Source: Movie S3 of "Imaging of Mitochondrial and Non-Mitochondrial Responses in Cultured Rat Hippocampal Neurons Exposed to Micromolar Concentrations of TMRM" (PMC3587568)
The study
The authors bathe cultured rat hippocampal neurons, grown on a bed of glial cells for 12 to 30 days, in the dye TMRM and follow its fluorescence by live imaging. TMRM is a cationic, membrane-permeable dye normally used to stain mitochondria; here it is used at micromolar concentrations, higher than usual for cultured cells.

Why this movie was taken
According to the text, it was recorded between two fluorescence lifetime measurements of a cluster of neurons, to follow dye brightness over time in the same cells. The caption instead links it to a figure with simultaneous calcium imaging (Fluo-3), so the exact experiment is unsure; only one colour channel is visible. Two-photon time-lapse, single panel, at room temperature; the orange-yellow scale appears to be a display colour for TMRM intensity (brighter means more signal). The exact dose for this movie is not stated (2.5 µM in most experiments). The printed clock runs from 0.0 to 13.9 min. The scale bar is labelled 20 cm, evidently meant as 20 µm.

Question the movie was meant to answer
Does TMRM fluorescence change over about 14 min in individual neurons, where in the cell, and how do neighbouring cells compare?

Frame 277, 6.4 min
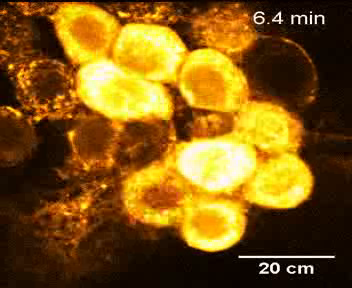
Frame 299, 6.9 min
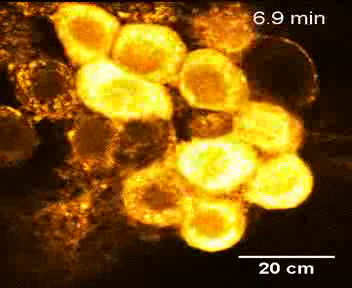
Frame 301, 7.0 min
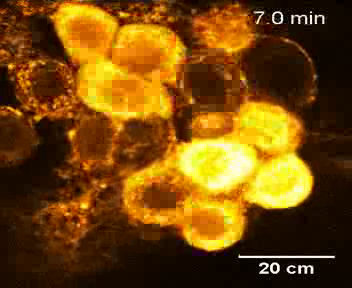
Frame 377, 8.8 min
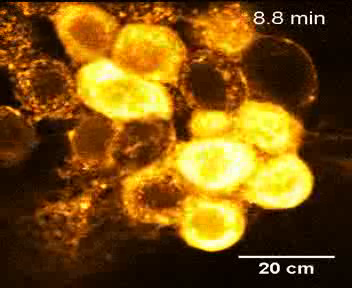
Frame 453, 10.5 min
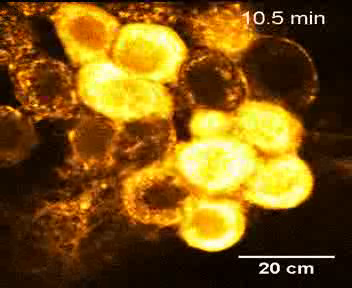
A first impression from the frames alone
Several drained cells brighten again soon after the probable imaging pause, as if scanning itself drives dye into the bright state. Seen: at frame 301 the first-switching and lower-edge neurons are dimmer than at 299. The lower-edge cell is bright again by about 7.5 min and the first switcher by about 8.3 min. The small soma follows from about 7.9 min. The start of the movie also shows early gains in several cells. Inference: if 301 begins a second run after a dark pause, mitochondria may have retaken dye, or the cell lost it, without light; renewed scanning then released it. Light on TMRM can reversibly depolarise mitochondria in muscle cells (cited in the notes). This makes the pause an accidental light-off test. Against it: the upper-centre neuron keeps falling until about 7.9 min, the lower-edge cell loses dye at the movie's start, and the emptied neuron does not recover.

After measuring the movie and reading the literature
Movie splice makes unrelated rebounds look synchronised
An unmarked gap in the middle of the movie, hidden by a continuous printed clock, can account for most of what looks like neurons brightening together when scanning resumed; only two of six dimmed oscillating neurons recovered in the stated window, no more than chance, while a small dip shared by five of six non-oscillating regions is real but its cause is untested.

First, what cannot be tested: no timestamps, light dose or focus record exist, so whether scanning caused anything at frame 301 stays open.

The claim is that drained neurons brightened together because scanning resumed after a pause. I find a true discontinuity, two of the three named rebounds, no excess of rebounds over chance, and a small shared dip the reader missed.

The discontinuity is firm. Frame 301 differs from 300 more than any other pair and lies off the codec's keyframe grid. One neuron goes from bright to empty in a single step while the clock runs on. Two runs of 300 frames are likely, by inference.

The named cells do not share one behaviour. The first switcher drops 27% and is back at 8.28 min; the lower-edge cell drops 11% and is back by 7.19 min; the small soma is 8% brighter after the seam and turned upward about 70 s before it. Of ten oscillating cells, six drop, but only two of those rebound by frame 377. That many rebounds occurs in 17% of uninterrupted windows. The lower-edge cell later makes two deeper dips and rebounds with no break. Oscillation through an unmarked gap is therefore enough for most of it, and the paper describes slow, unsynchronised oscillations.

Three measurements go against that reading. The first switcher's drop exceeds any within-run fall tested. Six down and one up is unusual if the gap was short. And five of six non-oscillating regions dip 4-12% and return, where at most two ever dip together elsewhere; all six also rise at movie start. In two of the five the dip outlasts the next keyframe; in the other three compression could contribute. Uniform gain change fits poorly, since bright cells and background barely move. Focus settling is my guess, but sharpness shows no loss at the seam, so a mild light effect survives.

Other junctions do not repeat the dip. In Movie S1, 3 of 18 blocks drop and the median steps up, though refocus is mixed in. All four Fig S1 traces shift upward at 30 min.

The authors rejected illumination because oscillations were present at once in dark-kept neurons. That does not settle whether light nudges dye. Light-driven TMRM flicker is known in myotubes.

Decisive test: raw timestamps, then planned dark pauses at several powers with locked focus, scoring non-oscillating cells separately. Meanwhile, kinetics in Movie S3 should not be read across 7.0 min.

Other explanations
1. Scanning releases dye, with dark recovery in the pause (reader): ~12%. FOR: 5 of 6 non-oscillating regions dip and return; 6 of 6 rise at movie start; first switcher's outlying drop. AGAINST: only 2 of 6 dropped oscillating cells rebound; small soma turns before the seam; lower-edge falls 28% and upper-centre 8% at movie start; no dip at the S1 seam; the authors saw no imaging-induced oscillations. Needed tests (timestamps, planned dark pauses, dose) cannot be run here.
2. Focus or stage settling, for the shared dip: ~50% of that component. FOR: -0.8 px settling in the left of the field over the first 24 frames; S1 changes structure at its seam. AGAINST: only 0.1 px at frame 301; texture broadly kept; sharpness index of dark-left, glia and top band shows no loss at 301. No z data.
3. Uniform laser or detector gain change: disfavoured. Right-mid -1%, centre -1%, dark round -2%, background -1% against dark-left -12%. But right-mid is itself low at frame 301 (496, back to 530 by 305), and the display LUT limits the test, so brief warm-up is not fully excluded.
4. Codec after the scene change: explains blockiness at 301-312 and possibly glia, dark3 and blurred top; not dark-left, dark2 or first switcher, still low after keyframe 313.
5. Saturation: pixels >700 about 1% of frame; minor.

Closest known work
Nearest on mechanism: PMC4244163 (passages opened). Same dye and illumination idea: reversible mitochondrial flicker in mouse myotubes, typically starting within 20 s of recording. Differs: short camera exposures, single-mitochondrion events, slow net signal loss, no dark-pause test in passages read. Nearest on phenomenon: PMC3587568 (source, opened): same cells and oscillations, illumination argued against. PMC9146742 (passages opened): model of laser 'photon stress' in TMRM-loaded heart cells; no restart rebound in passages read. PMC2813265, PMC4151091: search abstracts only. Seven searches returned no light-off/light-on rebound study in TMRM-loaded neurons. Left as new: only the unexplained 4-12% restart dip in non-oscillating regions of one movie, and the unmarked seam itself.

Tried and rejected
Texture decorrelation as a clock for gap length: regions disagreed (dark-left 0.79 across seam vs 0.93 within run at 11 frames; dark3 0.94 vs 0.91), so no length derived. Exponential fits: inconsistent time constants, some at the 400-frame bound. Bright- versus dim-pixel split within dark cells: biased by selecting on pre-seam frames, not relied on. First S1 alignment script failed; rerun, where whole-pixel shifts did not restore the correlation. Chance test of drop and rebound counts added last; its windows overlap, so probabilities are descriptive.

